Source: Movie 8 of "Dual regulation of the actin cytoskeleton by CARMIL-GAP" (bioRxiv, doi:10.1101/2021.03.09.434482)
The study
CARMIL proteins are scaffolds that bind Capping Protein, which caps actin filament barbed ends. CARMIL-GAP also carries a sequence resembling a GAP domain for Rho-related GTPases. The authors made Dictyostelium (AX3) cells lacking it and tested actin-dependent behaviours.

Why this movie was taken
It is one of three matched path-plot movies of single cells: wild type (Movie 6), knockout line M1 (Movie 7) and independent knockout line M2 (this one). Cells were starved at high density on black filters to ripple stage (about 5 h), dispersed and allowed to attach at low density on chamber slides. Their movement is described as random motility. Single grey transmitted-light view, no fluorescent marker. Red lines are tracks of each cell's centroid and red numbers label tracked cells; the full-length tracks are already drawn in the first frame, so they are an overlay, not cell structures. One image every 15 s; printed clock (min:s) 00:00 to 14:45. No scale bar in the frames.

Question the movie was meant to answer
How do ripple-stage cells lacking CARMIL-GAP move, how far and how fast, and what shape do they have?

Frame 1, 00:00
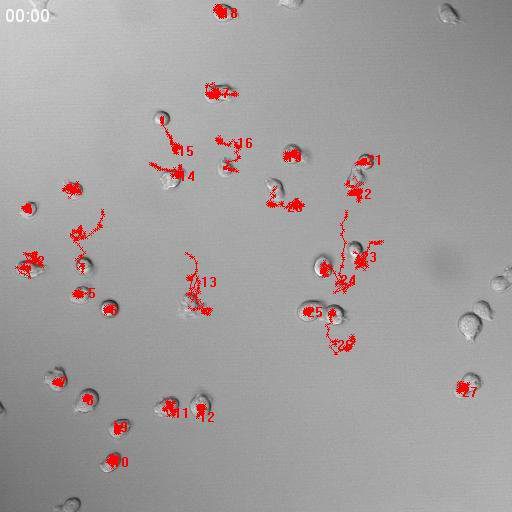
These are single Dictyostelium amoebae lacking CARMIL-GAP, starved to ripple stage and then dispersed. At this stage wild-type cells typically relay cAMP pulses and are becoming elongated, with an actin-rich front and a myosin II-contracted rear. At the front, Rac signalling drives Arp2/3 to branch actin filaments, while Capping Protein stops barbed-end growth and keeps the network short and stiff enough to push. CARMIL-GAP could act on both controls, by binding Capping Protein and by switching off a Rho-family GTPase, probably a Rac. The movie tests whether cells without it can still hold a front and travel when no gradient is imposed.

At the start, most cells are compact and round to oval, with little sign of a settled front and rear. Exceptions include cell 20, which is bent and elongated, cell 13, which has a thin, irregular margin, probably a spread protrusion, and an untracked cell with a pointed end. A few cells touch, such as 25 and its neighbour.

The pre-drawn tracks forecast uneven movement: many stay knotted within about one cell diameter, while 24, 13 and 4 (the cell above 5) end about three diameters from their starts. Recent replating could also round cells, but wild-type cells at the same clock time in Movie 6 are mostly elongated or branched, so weak polarity fits a motility defect better.

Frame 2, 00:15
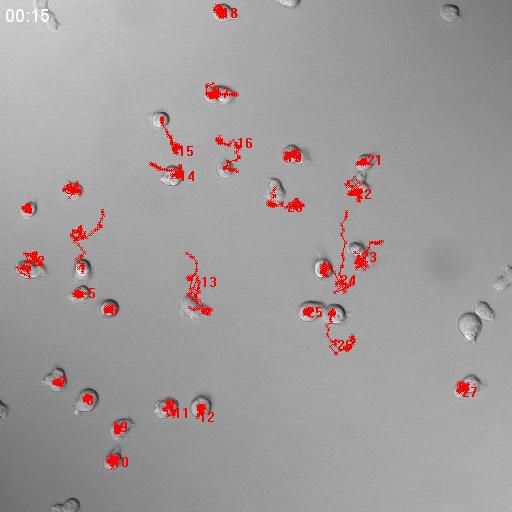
The knockout cells are remodelling their edges faster than they travel, so losing CARMIL-GAP has not stopped the cortex from protruding and retracting. Within 15 s, cell 9 pushes out a pointed extension, cell 10 draws in its blunt end while its opposite end tapers, and cells 7 and 27 also become more pointed, yet these cell bodies stay nearly in place. Cell 13 redistributes its thin, spread margin around the body, which supports the earlier reading of a protrusion.

Local bursts of Rac- and Arp2/3-driven actin assembly probably push these extensions out, while myosin II probably helps withdraw other regions. Wild-type Dictyostelium also turns over pseudopods within tens of seconds, so this activity alone is not a mutant trait. The question is whether any extension adheres and becomes a lasting front; some points could instead be trailing ends. Cells 6, 12 and 25 barely change.

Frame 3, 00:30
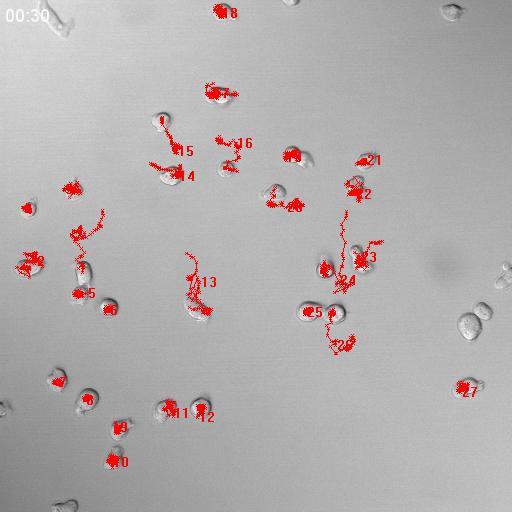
Some knockout cells now move cell body into their protrusions, going beyond the edge remodelling of the last interval. Cell 23 stretches from a compact body into two lobes, with the larger one lying along its coming path. The faint extension beside cell 19 fills into a thick lobe, and the cell above 5 lengthens until it touches 5. Actin assembly probably opens each new lobe, and myosin II contraction elsewhere probably squeezes cytoplasm into it. A neighbour sliding out from under cell 19 remains possible.

Other cells undo their asymmetry: cell 22 becomes more compact, cell 20 rounds up with a side bulge, cell 13 loses its thin margin, and the untracked pointed cell withdraws its tip. That tip was therefore short-lived, whether pseudopod or tail.

An untracked elongated cell advances into view, so losing CARMIL-GAP does not abolish polarity or travel. Cell 19's knotted track suggests its lobe will not become a lasting front. Cells 6, 12 and 25 stay still.

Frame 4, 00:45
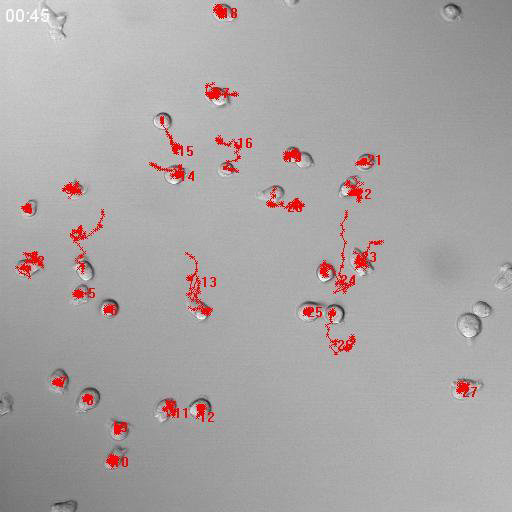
The knockout cells are still replacing protrusions rather than committing to one, so the missing step at this point looks like keeping a front, not making one. Cell 20's side bulge grows into a tapered extension pointing away from its later track, so it is probably a pseudopod that will fail. Cell 22, just compacted, stretches out again on a new side. Meanwhile cell 9 loses its point, cell 15 smooths into a sphere, and the cell above 5 shortens and breaks contact with 5.

Cell 23 fills the gap between its two lobes, probably as cytoplasm flows under cortical tension into one body. The elongated untracked cell trades its slim shape for an irregular one with side projections, so even its polarity is unstable.

The lobe beside cell 19 becomes smooth and round, nearly as wide as the cell. It grew from a faint extension over the last 45 s, so it is more likely 19's own lobe, perhaps inflated by cortical pressure like a bleb, than a neighbour. Cells 6, 12 and 25 remain quiet. Wild-type cells also swap pseudopods, so lifetimes must be compared with Movie 6.

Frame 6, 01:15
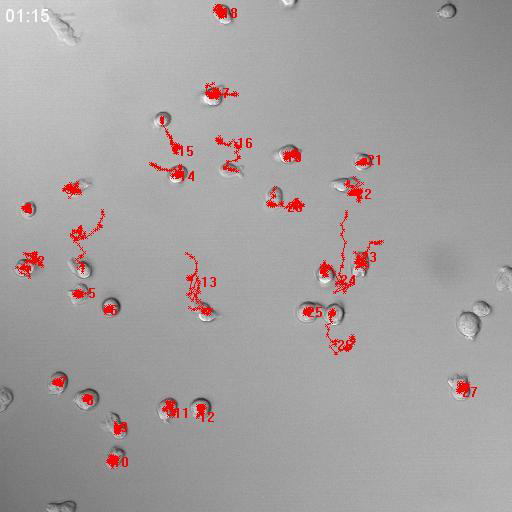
The knockout cells are still swapping protrusions, and some extensions now have rough lifetimes. Cell 20's tapered extension is gone by 01:00, so it lasted less than about 30 s and, as predicted, failed to become a front. Cell 9 starts a new extension by 01:00 and enlarges it. Cell 16 keeps a pointed process through both intervals, cell 22 stretches along a new axis, and cell 10 withdraws its point. Failed pseudopods probably lose Arp2/3-driven assembly or never grip the substrate, and cortical tension then pulls them back.

The elongated untracked cell smooths out, slims and keeps advancing the same way, so I overstated its instability: it lost its slim outline briefly but kept its direction. At least one mutant cell can therefore hold an axis.

Cell 19's round lobe shrinks at 01:00 and is gone by 01:15, when the cell is already protruding from the opposite side. The lobe was therefore 19's own, and its contents probably flowed back into the body under cortical tension. Cells 6, 12 and 25 remain quiet, so behaviour varies within this one line.

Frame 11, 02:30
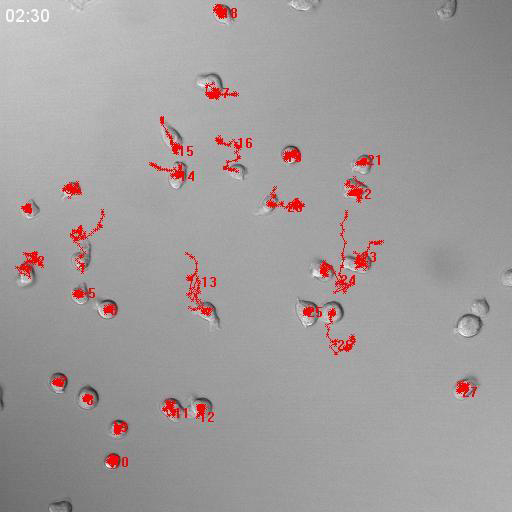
Some knockout cells now turn a protrusion into travel. Cell 15 breaks its spherical symmetry by 01:30, stretches along its coming track by 02:00, then draws its body forward about one cell diameter, leaving a narrow rear by 02:30. Actin assembly probably holds the front while myosin II retracts the tail, so CARMIL-GAP is not essential for coupling the two, and I overstated front maintenance as the missing step. The knot ending this track predicts a short run.

The cell above 5 reaches similar polarity differently: it spreads into several competing projections by 01:45, then resolves into one elongated body along its track, probably as one site wins and tension suppresses the rest. The elongated untracked cell does the reverse, branching before it largely leaves view.

Cells 9, 10 and 19 round up; cell 9's extension lasted under a minute. Cells 25 and 6, quiet until now, become angular and put out a point on one side, and cell 2 throws out a long lobe by 02:15, so their inactivity was a pause. Cell 13 sustains an extension pointing away from its main path.

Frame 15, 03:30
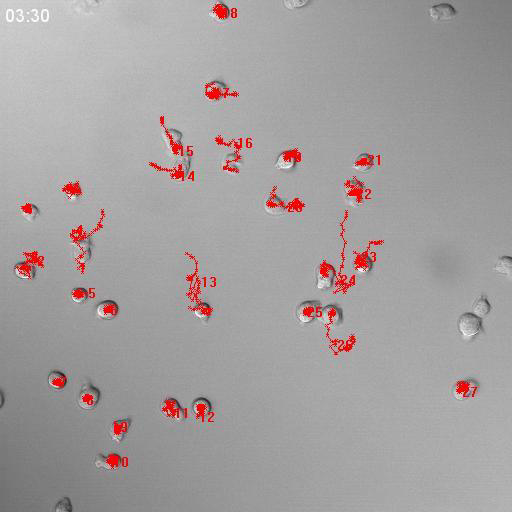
The knockout cells mostly cancel their asymmetries this minute, so short front lifetime still looks like their main limit. Cell 13's long-held extension collapses between 03:00 and 03:15, leaving a compact body. Cells 23 and 25 withdraw lobes or points and round up. Cell 15's run stalls: a sharp side projection appears by 03:00, and the cell then becomes blunter and broader. Probably a rival site of Arp2/3-driven assembly drew actin from the front, though weakened adhesion could also end a run.

Cell 24 re-aims rather than stops. Its protruding side swings from one flank to nearly the opposite one within about 30-45 s, with little travel; its long straight track therefore lies ahead.

The cell above 5 is the exception, shifting its body along its coming path. Cell 16 builds a flat lobe toward its own path.

Cells 9 and 10 leave their rounded state with new extensions, and cell 8 raises a small, faint lobe, so rounding is reversible. Cell 6 leans out on one side until 03:00, then draws its point in. Cell 12 remains round.

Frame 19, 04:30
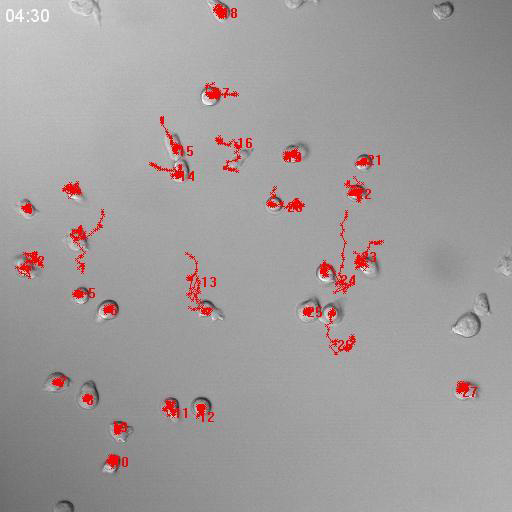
The knockout cells can recover polarity after losing it, so a short-lived front need not end a run. Cell 15 drops its side projection by 04:00, slims along its original axis and edges forward to meet cell 14; its stall was therefore a pause, and any rival front lost. Cell 16 extends its flat lobe into a thin process by 04:15, then shortens it as its body follows, consistent with a protrusion that grips while the rear contracts.

Cell 19 reverses instead: its taper collapses by 04:00 and a bulge appears on the opposite side by 04:15. Probably tension released at one cortex lets actin assembly restart elsewhere. Cell 24 rounds up rather than beginning its run, and cell 20 rounds too. Cell 13 grows a new, forked extension, again away from its main path.

Cell 8's small lobe broadens into a teardrop-shaped body, and its round neighbour 7 tapers, so quiet cells are still becoming active. Cell 12 remains round.

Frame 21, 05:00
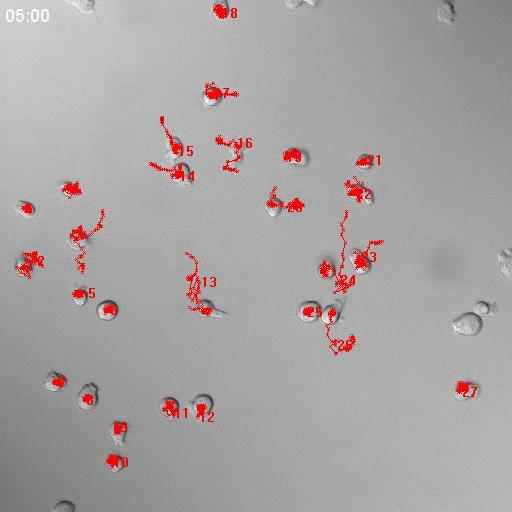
The knockout cells can settle competition within one protrusion without making it a front. Cell 13's forked extension merges into one tapered process by 04:45, then thins and lengthens while its body barely moves. It still points away from the coming track, so it is probably becoming a stretched, adherent tail; a failing pseudopod would also fit. The cell touching 25 grows a thin process by 04:45, also opposite its later path, so in these cells the most conspicuous extension need not lead.

Cell 16 withdraws its thin process and realigns along its track, so my suggestion that this process gripped and pulled the body forward is weakened. Cell 23 lengthens as a lobe forms on the side away from its bulk at 04:30; cells 14 and 22 also protrude, probably through renewed Arp2/3-driven assembly. Cell 15 shortens against cell 14.

Cell 12, quiet until now, grows a small side projection by 05:00, so even the most inactive cell was only pausing. Cells 10 and 25 become rounder.

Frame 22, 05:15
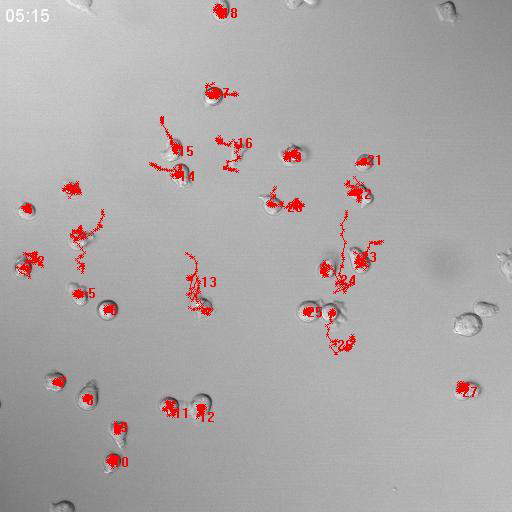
The knockout cells can dismantle a long extension within a single 15 s interval. Cell 13's process, about one cell diameter long, is gone by 05:15, leaving a compact body almost where it was. Such fast withdrawal probably reflects lost adhesion plus myosin II-driven cortical tension. The body gained little ground, so my adherent-tail reading is weaker, though a released tail still fits.

Other cells start afresh as quickly. Cell 20, previously rounding up, extends a curved, tapered point away from its later main path, its second misdirected extension after the one lost around 01:00. The cell touching 25 replaces its single thin process with several short projections on the same side, as if one site of actin assembly had split into competing ones; that suits active protrusion better than a tail.

Cell 15 broadens into a side lobe next to cell 14, cell 10 begins to taper, and cell 8's taper sharpens. No tracked cell clearly starts a run, so edge turnover again outpaces travel.

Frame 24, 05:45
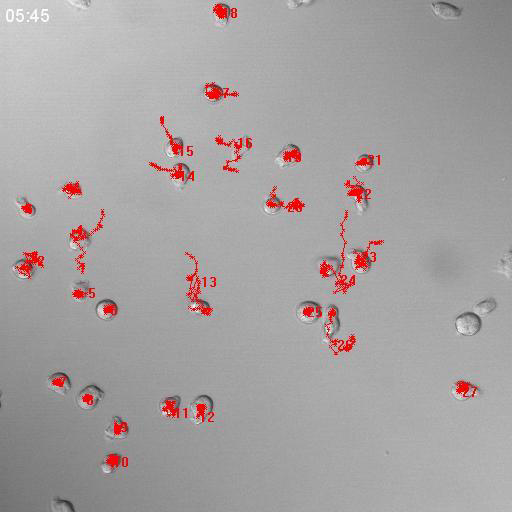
The knockout cells again show that competing protrusions can resolve into one working front. The cell touching 25 loses most of its short side projections by 05:30 and sends a new lobe along its coming track. By 05:45 enough of the body has entered the lobe to leave a narrow waist and a smaller rear. Actin assembly probably stabilises the new front while myosin II squeezes cytoplasm forward, so losing CARMIL-GAP still permits symmetry breaking within 30 s. The front formed at a fresh site, so none of the earlier projections clearly won.

Cell 20 repeats its failure: its curved point persists to 05:30, then is gone by 05:45, leaving a round cell. Cell 9 swaps its taper for projections elsewhere, and cell 8's taper becomes a hook on another side. Cell 22 lengthens away from most of its track.

Cell 10 and a previously round cell grow smooth, rounded knobs. These may be pressure-driven blebs rather than Arp2/3-built pseudopods, which this unlabelled view cannot separate.

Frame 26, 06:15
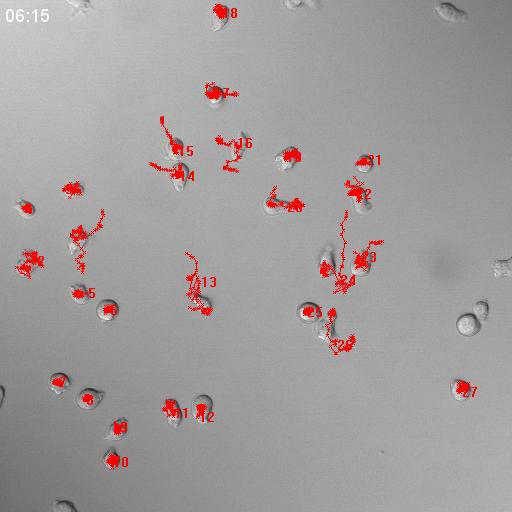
Several knockout cells are turning fresh asymmetry into elongation, and one now points the right way. Cell 20, round at 05:45, puts out small points by 06:00 and by 06:15 has stretched along its later main path, after two misdirected attempts. A failed pseudopod therefore does not fix where the next one forms; chance Rac and Arp2/3 activity elsewhere in the cortex probably starts the new one.

The cell touching 25 draws its narrow rear into the main body, probably by myosin II contraction, but then spreads a thin lobe sideways toward 25. I overstated its front as resolved: it moved the body only briefly before a rival appeared. Cell 24 rounds, then tapers away from its next steps; the blurred tip may be lifted off the substrate, so it may not grip. Cell 11 lengthens, while cell 23 absorbs its side lobe.

Cell 10's knob disappears within 30 s, which suits a bleb but also a short-lived pseudopod.

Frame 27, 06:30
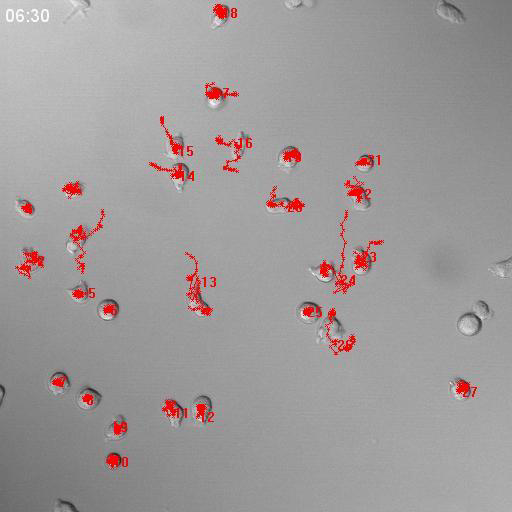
Cells lacking CARMIL-GAP now split between using their asymmetry and cancelling it. Cell 20 follows through: its bulk shifts into the elongation along its main path and its rear edge moves up behind, so this third attempt carries cytoplasm forward, probably by front actin assembly with myosin II contraction behind. Cell 13 also lengthens along its coming track, after two misdirected extensions, though whether the leading side holds is not yet clear. The cell touching 25 spreads along its path while keeping a thin, uneven lobe on the flank near 25, so the rival front has not stopped it.

Cell 24 loses its blurred taper within 15 s and grows a short point at roughly a right angle to it; this suits a tip that never gripped, with actin assembly then starting elsewhere in the cortex. Cells 10 and 19 round up and cell 8 loses most of its hook, while cell 5 sprouts two points at once, a fresh competition.

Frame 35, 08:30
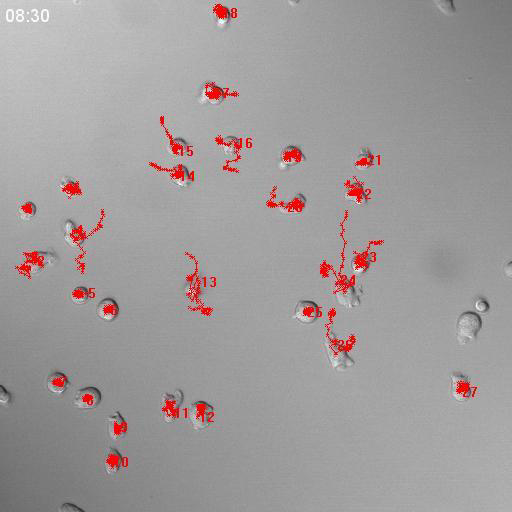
Several knockout cells now complete short runs, so the machinery for moving the whole body still works without CARMIL-GAP. Cell 20 shifts about one cell length along its main path and draws in its rear, completing its third attempt. The cell once touching 25 loses its thin flank lobe by 07:15 and moves away behind a broad front, despite a side lobe near 08:15. Cell 13 climbs its track, then withdraws its leading lobe between 08:15 and 08:30.

Cell 24 finally leaves its starting knot. It first extends a lobe toward 23, then redirects and carries its body over by 08:15, ending with a broad, thin lobe facing away from its later straight path. Probably Arp2/3-driven assembly shifted to a new site, and myosin II contraction emptied the rear.

Cell 19 extends a large lobe by 07:15 that tapers, rounds into a blurred ball and shrinks to a knob while its body stays put; it probably never gripped. Its round lobe near 00:45 was taken back in the same way, so such failed lobes recur in this cell.

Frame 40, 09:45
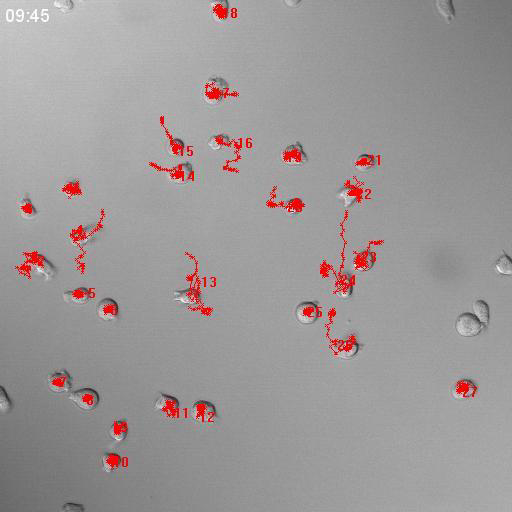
The knockout cells are mostly undoing their recent polarity, and even broad fronts are not permanent. Cell 24's thin lobe, facing away from its later path, swings round its flank by 09:00 and withdraws by 09:45, leaving a compact body. The cell once touching 25, now clearly 26, loses its long axis by 08:45, spreads sideways by 09:00, then rounds. Probably actin assembly shifts along the cortex before myosin II tension and lost adhesion reclaim the old front.

Cell 20 ends its run with a tapered side extension lasting roughly 30-45 s. Cell 19 loses its knob and promptly protrudes from the opposite side, still without travel. Cell 13 sends out a blurred lobe, perhaps lifted off the substrate, then a forked one on the opposite side by 09:45, again off its later path.

Cell 16 does move a short way along its track, and cell 4 (the one above 5) lengthens toward its later path. Cell 22 spreads a notched lobe, possibly two competing fronts. Cell 25 rounds up.

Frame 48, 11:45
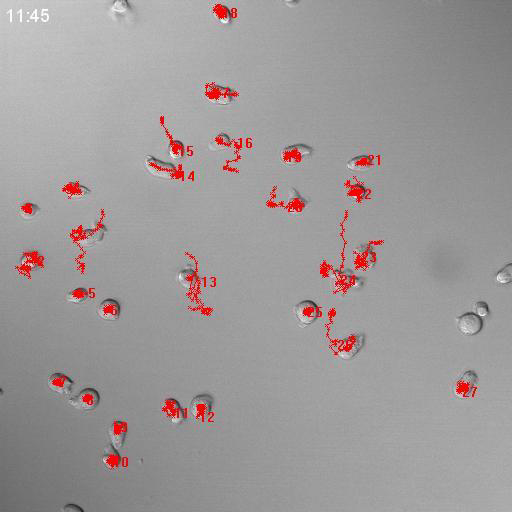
The knockout cells are again converting asymmetry into elongation, and some now hold one axis for a minute or more. Cell 14, compact beside 15, stretches along its coming track by 10:30, is sausage-shaped by 10:45 and keeps that axis to 11:45, so one front has probably kept winning Arp2/3-driven assembly while its rear still lags. Cell 17 goes from round to elongated along its track more slowly.

Cell 13 repeats its old pattern, merging its fork into one tapered process and losing it by 10:30, but then carries its body about one diameter up its track before rounding. Withdrawing the rival may have freed actin and tension for this move.

Cell 19 grows a point into a long, curved lobe lasting over a minute with no clear body shift, so persistence alone does not give travel; weak grip is one possibility. Cell 24 still swaps lobes between opposite flanks. Cell 4 rounds toward its left-hand knot, then re-extends toward its later path. Cell 12 lengthens, while 22 retracts its notched lobe.

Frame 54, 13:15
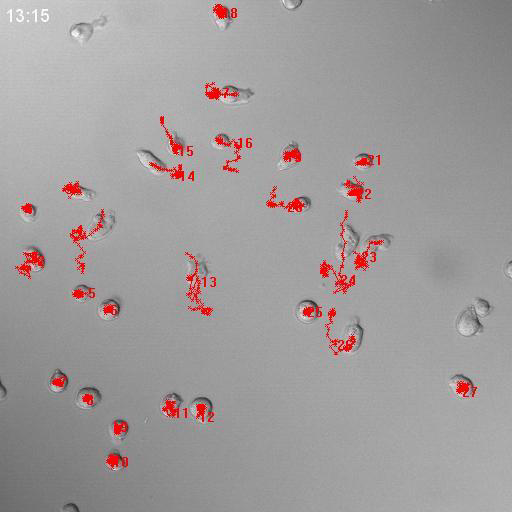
Several knockout cells now convert polarity into whole-body travel at the same time, the strongest sign yet that the front-to-rear machinery works without CARMIL-GAP. Cell 24 finally starts its long straight path: a side projection at 12:30 and a flank lobe at 13:00 compete with its advance, yet by 13:15 one elongated body lies more than a diameter along the track. Probably its front kept winning Arp2/3-driven actin assembly while myosin II drew in the rest.

Cell 23 stretches out of its knot, slims and pulls its rear clear. Cells 4 and 17 also carry their bodies along their paths, 14 edges forward and 13 lengthens up its track. An untracked cell passing above them elongates, then gathers its bulk ahead of a thin process, probably a tail.

Cell 19 instead replaces its long lobe with a taper on another side without travelling, while 26 lengthens nearly in place. Cells 7, 9 and 10 become compact, so the line remains strikingly mixed.

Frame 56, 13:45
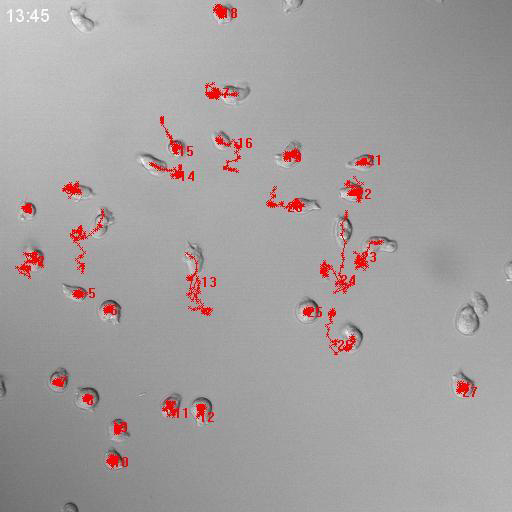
Fewer knockout cells are now gaining ground, but cells 24 and 13 still carry their whole bodies forward. Cell 24 sheds its flank lobe and slims by 13:30, then becomes an oval by 13:45 while its body keeps advancing about a quarter of a cell diameter every 15 s; the rear is probably drawn in by myosin II at about the pace the front grows. Cell 13 first reaches up to one side of its track with a blurred lobe. By 13:45 it has replaced that with points on the track's side and its body has moved up, so it re-aimed without stopping.

Cells 17 and 4 hardly advance, and 26 loses its long axis. Cell 19 swaps its taper for a crown of small points, then a side projection, still in place. Cells 5, 20 and 21 become tapered, but 20 stretches beyond nearly all its track, so little travel follows.

The untracked cell near the clock spreads a new lobe on the side opposite its thin process by 13:30 and shifts that way, as expected if the process is a tail. By 13:45 it has lost both and swung back, so that front lasted under 30 s.

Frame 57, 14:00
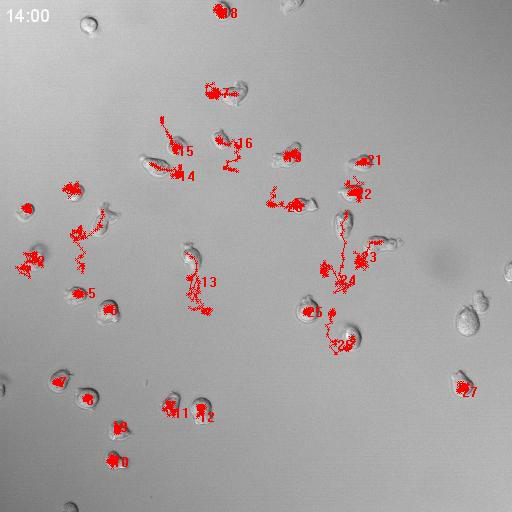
The knockout cells are splitting or cancelling fronts more than travelling, and a polarised shape can vanish within 15 s. The untracked cell near the clock goes from elongated and pointed to nearly spherical, while cells 3 and 5 pull in their tapers. Myosin II-driven cortical tension, perhaps with lost adhesion, probably drives this rounding.

Cell 13 resolves its several points into one knobbed protrusion on the side its track bends toward, with its bulk gathered behind, so one site of actin assembly has probably won for now. Cell 4 does the opposite: its leading end forks into two diverging projections, probably rival Arp2/3-driven sites. Cell 24 broadens at its front but still advances about a quarter of a diameter, the same pace as before, so its run continues.

Cell 20's point flares into a blunt lobe behind a narrow waist, and cell 19 widens its side projection, both without clear travel. Cell 23's rounded end becomes narrow and ragged. Cells 8 and 22 barely change.

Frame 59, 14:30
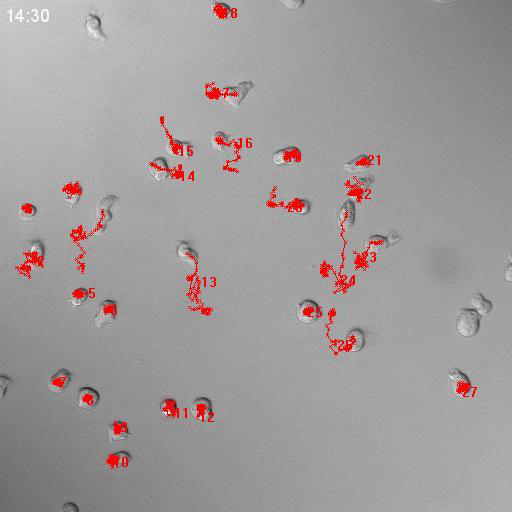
Some knockout cells now settle rival protrusions without losing their run, while others cancel them and round up. Cell 24 shows a broad, two-cornered front at 14:15, but by 14:30 it has slimmed to a single point and carried its body further along its track, almost reaching 22. It has kept about one cell diameter per minute since 13:15, so competing sites of Arp2/3-driven assembly can probably narrow to one without stopping the rear. Cell 4's fork likewise becomes one smooth, curved lobe, with much less clear body movement. Cell 13 follows its bending track, its bulk moving up behind its chosen side.

Cells 19, 20 and 25 withdraw their projections, mostly between 14:15 and 14:30, leaving smooth ovals or, in 25, a near-perfect circle. Cell 14 also pulls in its long leading end and broadens, probably through myosin II-driven cortical tension once the front's actin assembly or grip fails.

Rounding remains reversible: the untracked cell near the clock regains a tapered process within 15 s and keeps it, though front and rear are unclear. Cell 22 extends a new lobe beside 24's tip, 17 sharpens a pointed one, and cell 6, among the quietest, spreads a broad lobe.

